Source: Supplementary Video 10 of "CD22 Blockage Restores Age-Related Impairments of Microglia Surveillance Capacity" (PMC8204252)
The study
The authors use two-photon microscopy of acutely prepared brain slices from adult (7-8 months) and aged (13-16 months) male CX3CR1-GFP reporter mice to measure the shape and process movements of microglia, and test what a CD22-blocking antibody does to them.

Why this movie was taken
It is the aged, untreated example, to be compared with a similar movie from an adult mouse; no antibody was added. Microglia express GFP, shown in white on black. Single panel, labelled "aged untreated". The methods describe 300 µm coronal slices imaged in hippocampal CA1, more than 80 µm below the cut surface, with one chosen microglia centred in the field. Each frame is a maximum projection of a stack about 60 µm deep (1 µm steps); the field is about 130 µm wide. There are 8 frames, with a printed clock running from 0 to 21 min (about 3 min apart if evenly spaced). Scale bar 20 µm.

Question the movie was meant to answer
What do microglia in an aged brain slice look like, and how do their processes behave over time without treatment?

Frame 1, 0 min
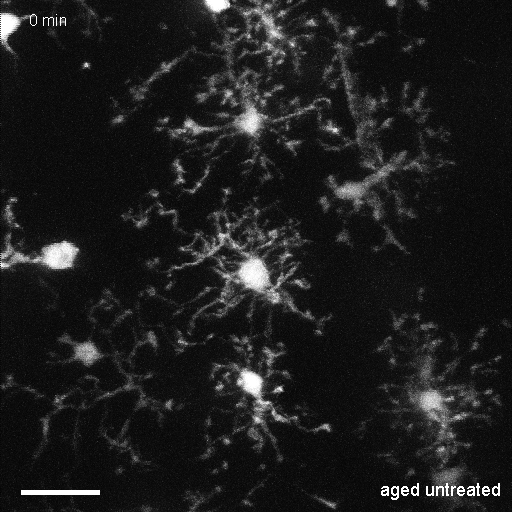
Microglia, the brain's resident immune cells, share out this aged hippocampal tissue, each filling its own patch with branched processes. The neurons, astrocytes and vessels between them carry no GFP and so look empty. In healthy brain, microglia keep the soma still while actin-driven processes extend and retract over minutes, sampling synapses and debris. In other work this surveillance does not need P2Y12, whereas ATP or ADP from injured cells draws tips in through P2Y12 (PMC5783715). The experiment asks how aged microglia look and move with no CD22-blocking antibody added, so this cell population serves as a baseline.

At the start the cells are mostly ramified, not amoeboid. The central microglia has a compact soma and a dense, kinked arbor spanning roughly 50 µm, and its neighbours' arbors meet it with little obvious overlap, although the projection flattens depth. The population is uneven: one cell has a thick, elongated trunk, perhaps following a vessel, and at the field's edge a bright, rounded body about 9 by 7 µm sits on a stalk whose base also bears a thin upright process. It is soma-sized, so it may be a poorly branched cell body or a swollen process ending. Two other compact, bright bodies are cut off by the field edges. Age, slicing injury or both could explain such shapes; one time point cannot separate them or show motility.

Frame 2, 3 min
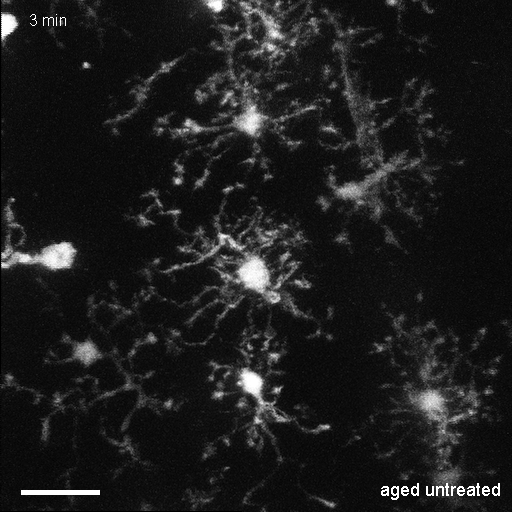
These aged microglia are alive and actively remodelling: within 3 minutes the fine ends of their arbors change shape while somata and main trunks hold their places. On the central cell, one branch loses its hooked tip, and a lower process now runs continuously to a fragment that looked separate earlier; it either grew or its thin neck came into better view. The cell above also loses a hooked tip. Gains and losses happen side by side with no shared direction, which fits local surveillance better than a convergent response to a nearby injury. Actin assembly and disassembly in the tips is the probable driver.

The bright rounded body holds its size while its stalk thickens, so cytoplasm may be shifting into the stalk, though whether the body is a soma or a swollen ending stays open. A thin process beside the stalk now curls through an arc some 5–6 µm longer, up to about 2 µm/min; a faint patch already lay on its path, so part of this may be better visibility. This odd-looking cell's surroundings are therefore also motile.

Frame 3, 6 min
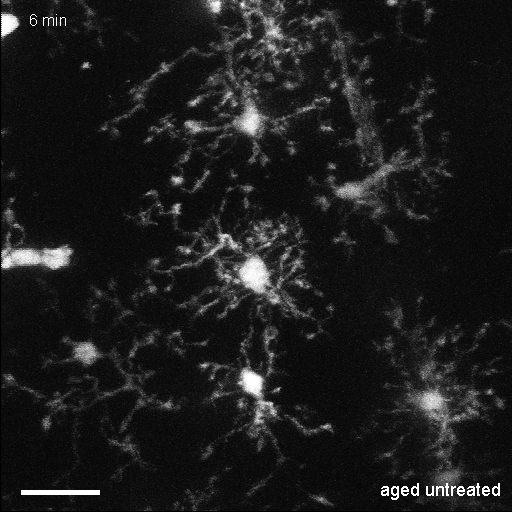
The cell with the rounded body is redistributing its contents fast. Over these 3 minutes the bulb narrows while the slender stalk behind it swells to about the same width, leaving a shallow waist between two masses. The far end retreats only about 1 µm, so cytoplasm, and possibly a nucleus, is probably being squeezed into the stalk by actomyosin contraction. This strengthens the earlier idea of a shift and argues against a passive, inert swelling. It does not identify the cell: it could be a reactive microglia or a GFP-expressing monocyte or macrophage, perhaps confined along a vessel.

The ramified cells keep surveying from fixed somata. The central cell's long branch lengthens its tip by 1–2 µm, and its lost hook is back in nearly the same place as a side twig of about 4 µm. The cell above likewise regains the bent filament it had lost. Such returns suggest repeated probing of one spot, or thin tips passing in and out of view.

Below the central cell, the tangle of fine ends resolves into two straight processes rising beside the lower soma, and one runs into a rounded outline 3–4 µm across. It could be a phagocytic cup or a swollen tip; no cargo is labelled.

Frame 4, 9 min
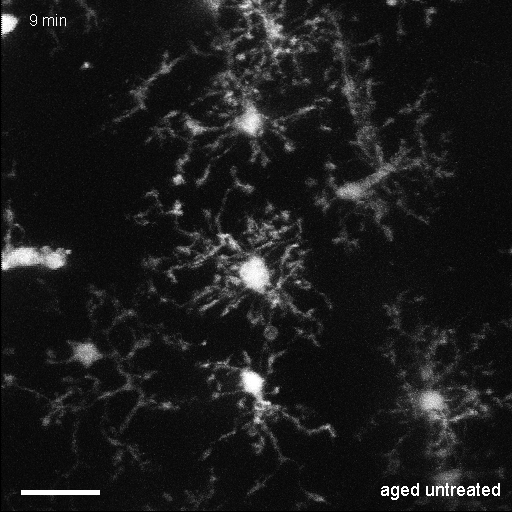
The ramified cells continue the reversible tip growth expected of probing surveillance. The central microglia withdraws about 4 µm of the long branch that had just extended, back to its side twig, which becomes the end. Its upward process loses a downturned hook while gaining a branch the opposite way. Local actin turnover, with the trunk held steady, probably drives both.

Between this cell and the one below, the linking processes thin or withdraw, but the rounded outline at the end of one of them stays exactly in place and now stands out almost alone. Whatever formed it is therefore steadier than the process that led to it. It could be a phagocytic cup or a rounded tip.

The outlier keeps shifting its bulk away from its free end: the end lobe shrinks, the inner mass is now the larger one, and small knobs jut from the surface, probably blebs or ruffles from cortical contraction. Its curled side process has retracted several micrometres too. Another compact bright body, at the field edge above the upper cell, has almost gone from view while nearby ramified somata stay put, so it may be moving as well.

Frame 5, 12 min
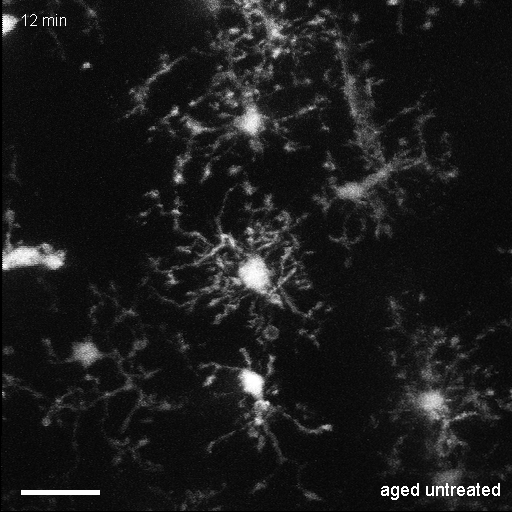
The ramified microglia keep revising their borders from fixed somata, growing in some places while thinning in others. The central cell's left upper process, earlier a faint thread with a separate knob, is now continuous and ends about 3 µm short of its neighbour's descending tip. Neither tip crosses, which fits contact-sensing that keeps territories apart, though no contact is visible. The long branch that had shortened grows back by about 4 µm, returning to its former reach. Above the soma, a speck has become a side branch of about 5 µm.

Beside the thick-trunked cell, fine processes complete a loop about 5 by 7 µm whose far limb had only begun to show, perhaps around an unlabelled cell or by overlap in depth. The smaller ring below the central cell persists and looks more hollow, so it outlasts a fleeting probe; engulfment remains unproven.

The outlier's free end withdraws about 1.5 µm and loses its outermost knob, while the inner mass stays dominant and its curled side process shrinks to a stub. Its contraction therefore continues.

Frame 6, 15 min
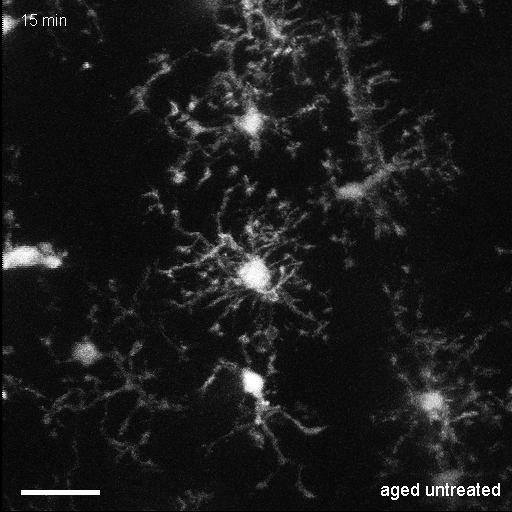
These aged microglia test shapes and abandon them, yet some outgrowths are large. The lower-right cell sends beaded processes into the empty border toward the thick-trunked cell, and the clear gap between them falls from about 14 to 7 µm in 3 minutes. Such speed probably reflects local actin assembly, though a separate bead at the front may be a process partly out of view.

The loop beside the thick-trunked cell has come apart, leaving one short branched fragment. That argues against stable engulfment there, although overlapping processes moving in depth would look the same. Higher on that trunk, comb-like side twigs several micrometres long now stand out.

The small ring below the central cell keeps its place, fainter, beside a wider curved process. A process from the lower cell extends about 3 µm toward this spot, perhaps drawn by a shared local cue, but the cargo remains unknown.

The central microglia replaces a curled upper tip with straighter, outward-pointing filaments. Its left upper process has withdrawn from the neighbour's tip and turned sideways, widening the gap; mutual avoidance could explain this, as could ordinary retraction.

The outlier barely retreats at its end, which narrows slightly while a thin knob pokes outward, so its cortex stays active.

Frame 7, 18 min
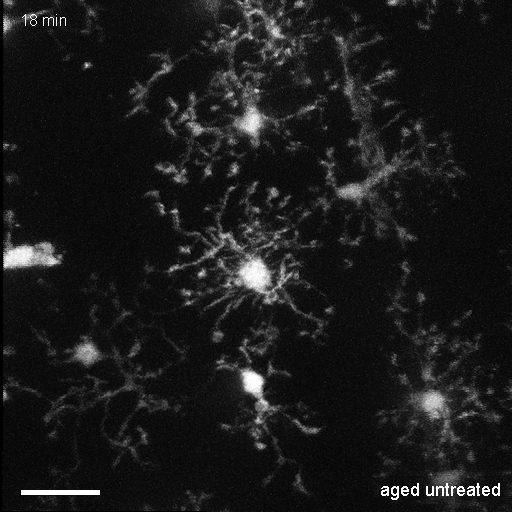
The microglia remodel some individual branches almost completely while their somata stay put. The bright cell below the central one gives the clearest case: its bent left process withdraws by about 8 µm to a forked stub, roughly 2.5 µm/min, while a short twig grows from the soma's other side. That probably reflects local actin disassembly, not whole-cell retraction.

The loop beside the thick-trunked cell re-forms in the same place and at nearly the same size after one frame's absence. A process returning so exactly may be circling a fixed, unlabelled structure, or the same loop may have slipped briefly out of view, so its break-up no longer counts strongly against a lasting contact. The smaller ring dims in a looser tangle, yet its round outline persists. It has now lasted at least 12 minutes; in spinal cord slices, microglial cups last about 6–9 minutes on average (PMC7250868). The central cell also carries a swollen tip about 3 µm wide, joined to a lower process; a new probe, a cargo-holding end or better alignment in depth would all fit.

The lower-right and thick-trunked cells both extend toward each other, narrowing the empty border to about 5 µm.

In the outlier, the waist fills out, the end lobe dims and its upper knob broadens, so cytoplasm continues to redistribute.

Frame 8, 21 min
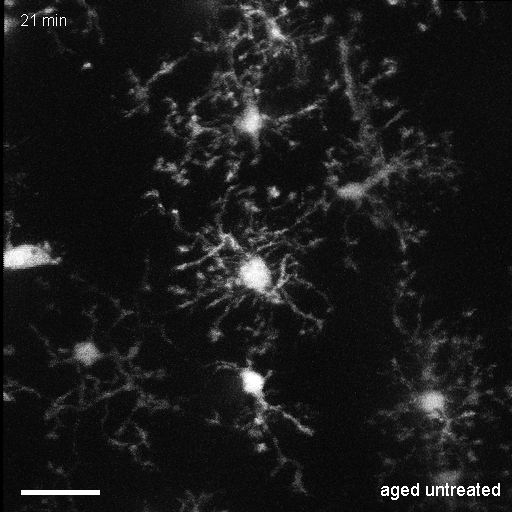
Two territorial borders now nearly close. The central microglia's upper-right filament becomes continuous and reaches the fine tuft that the thick-trunked cell has held there since the start, about 4 µm short of that cell's soma. About 12 µm of filament looks newly joined, but a fragment already lay along most of it, so the real advance is probably nearer 4 µm. On the other border, the lower-right cell's beaded process and the thick-trunked cell's descending one close to about 2 µm. The projection cannot show whether tips touch.

The ring below the central cell finally breaks into a few strands, with no sign that anything was carried to a soma, while the swollen tip nearby persists. The loop beside the thick-trunked cell also loses one limb again. The bright lower cell loses its right-hand twig and regrows a thin arched process from its left stub.

The outlier's end lobe collapses into a tapered tip and narrow spike as its bulk gathers in the inner mass. Its visible GFP has also fallen by nearly a fifth since the start while ramified somata stayed nearly constant, so the cell may be moving out of the field or in depth.

Over 21 minutes, then, the ramified aged, untreated microglia keep their somata fixed and tips motile; whether slower than adult cells needs the companion movie.

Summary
Ramified microglia in this aged hippocampal slice each hold a patch of tissue from a soma that shifts less than about 0.7 µm in 21 min, and keep testing it with fine processes, probably by local actin assembly and disassembly. Hooks lost by 3 min were back in place by 6 min. The central cell's long branch extended by 6 min, withdrew about 4 µm by 9 min and regrew by 12 min. A ring 3–4 µm across stood between the central and lower cells from 6 to 18 min, fading, and broke up by 21 min. A loop beside the thick-trunked cell was complete at 12 min, broken at 15 and back at 18. The cell below withdrew a process by about 8 µm between 15 and 18 min and had partly regrown it by 21 min. The lower-right and thick-trunked cells closed a gap of about 14 µm at 12 min to about 2 µm at 21 min.

One outlier deformed as a whole. Its round bulb became two linked masses by 6 min and a single tapered body by 21 min; its free end retreated about 5 µm and its visible bulk shifted inward by a similar distance. Actomyosin contraction or a soma sliding along its process could do this. Its visible GFP fell by nearly a fifth, so it may be leaving the field.

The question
The movie answers the question partly. It shows clearly that untreated microglia in this aged slice are mostly ramified, with compact somata and branched arbors (0 min), and that their processes extend, retract and change shape within 3 min while somata stay put (compare 0, 6, 12, 15 and 21 min). No field-wide convergence on one target appears. It does not show what is due to age. In the adult companion movie the central cell's arbor changed somewhat more per 3 min (about 28%, against 22% here), but an aged cell given control IgG fell between (about 26%), and this is one cell from each. Nor can it show any role for CD22, since no antibody was added. Projection through depth and 3-min sampling also hide some movements, and slice preparation itself alters microglia over hours (PMC11208608).

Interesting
First, the outlier is not the only bright, compact body to change: one at the upper edge is gone by 12 min and one at the upper-left corner shrinks steadily to almost nothing by 21 min. In aged cortical slices, others found a subset of microglia with mobile somata, absent in young animals (PMC13365027). These cells could be that, or macrophages or monocytes. A similar stalked round cell in the adult companion movie stayed still, so the shape alone is not special to age. I am confident of the outlier's deformation, but not of its identity or of the others' movement, which depth drift could mimic. A wider field with P2RY12, CD206, vessel and nuclear labels would test this.

Second, two borders nearly close by 21 min: the one between the thick-trunked and lower-right cells, where both sides grew, and the one between the thick-trunked and central cells. Territorial borders may be renegotiated within minutes. I am fairly sure of the approach, not of contact; two-colour sparse labelling in full 3D would show whether tips touch or repel.

Third, the ring lasted at least 12 min, longer than the average microglial cup in spinal cord slices (about 6–9 min, PMC7250868), and the loop came back to the same place. Both may mark fixed, unlabelled targets. My confidence is low, because swollen tips or overlapping processes would look alike. Labelled synapses or apoptotic cells, with faster imaging, would reveal any cargo.

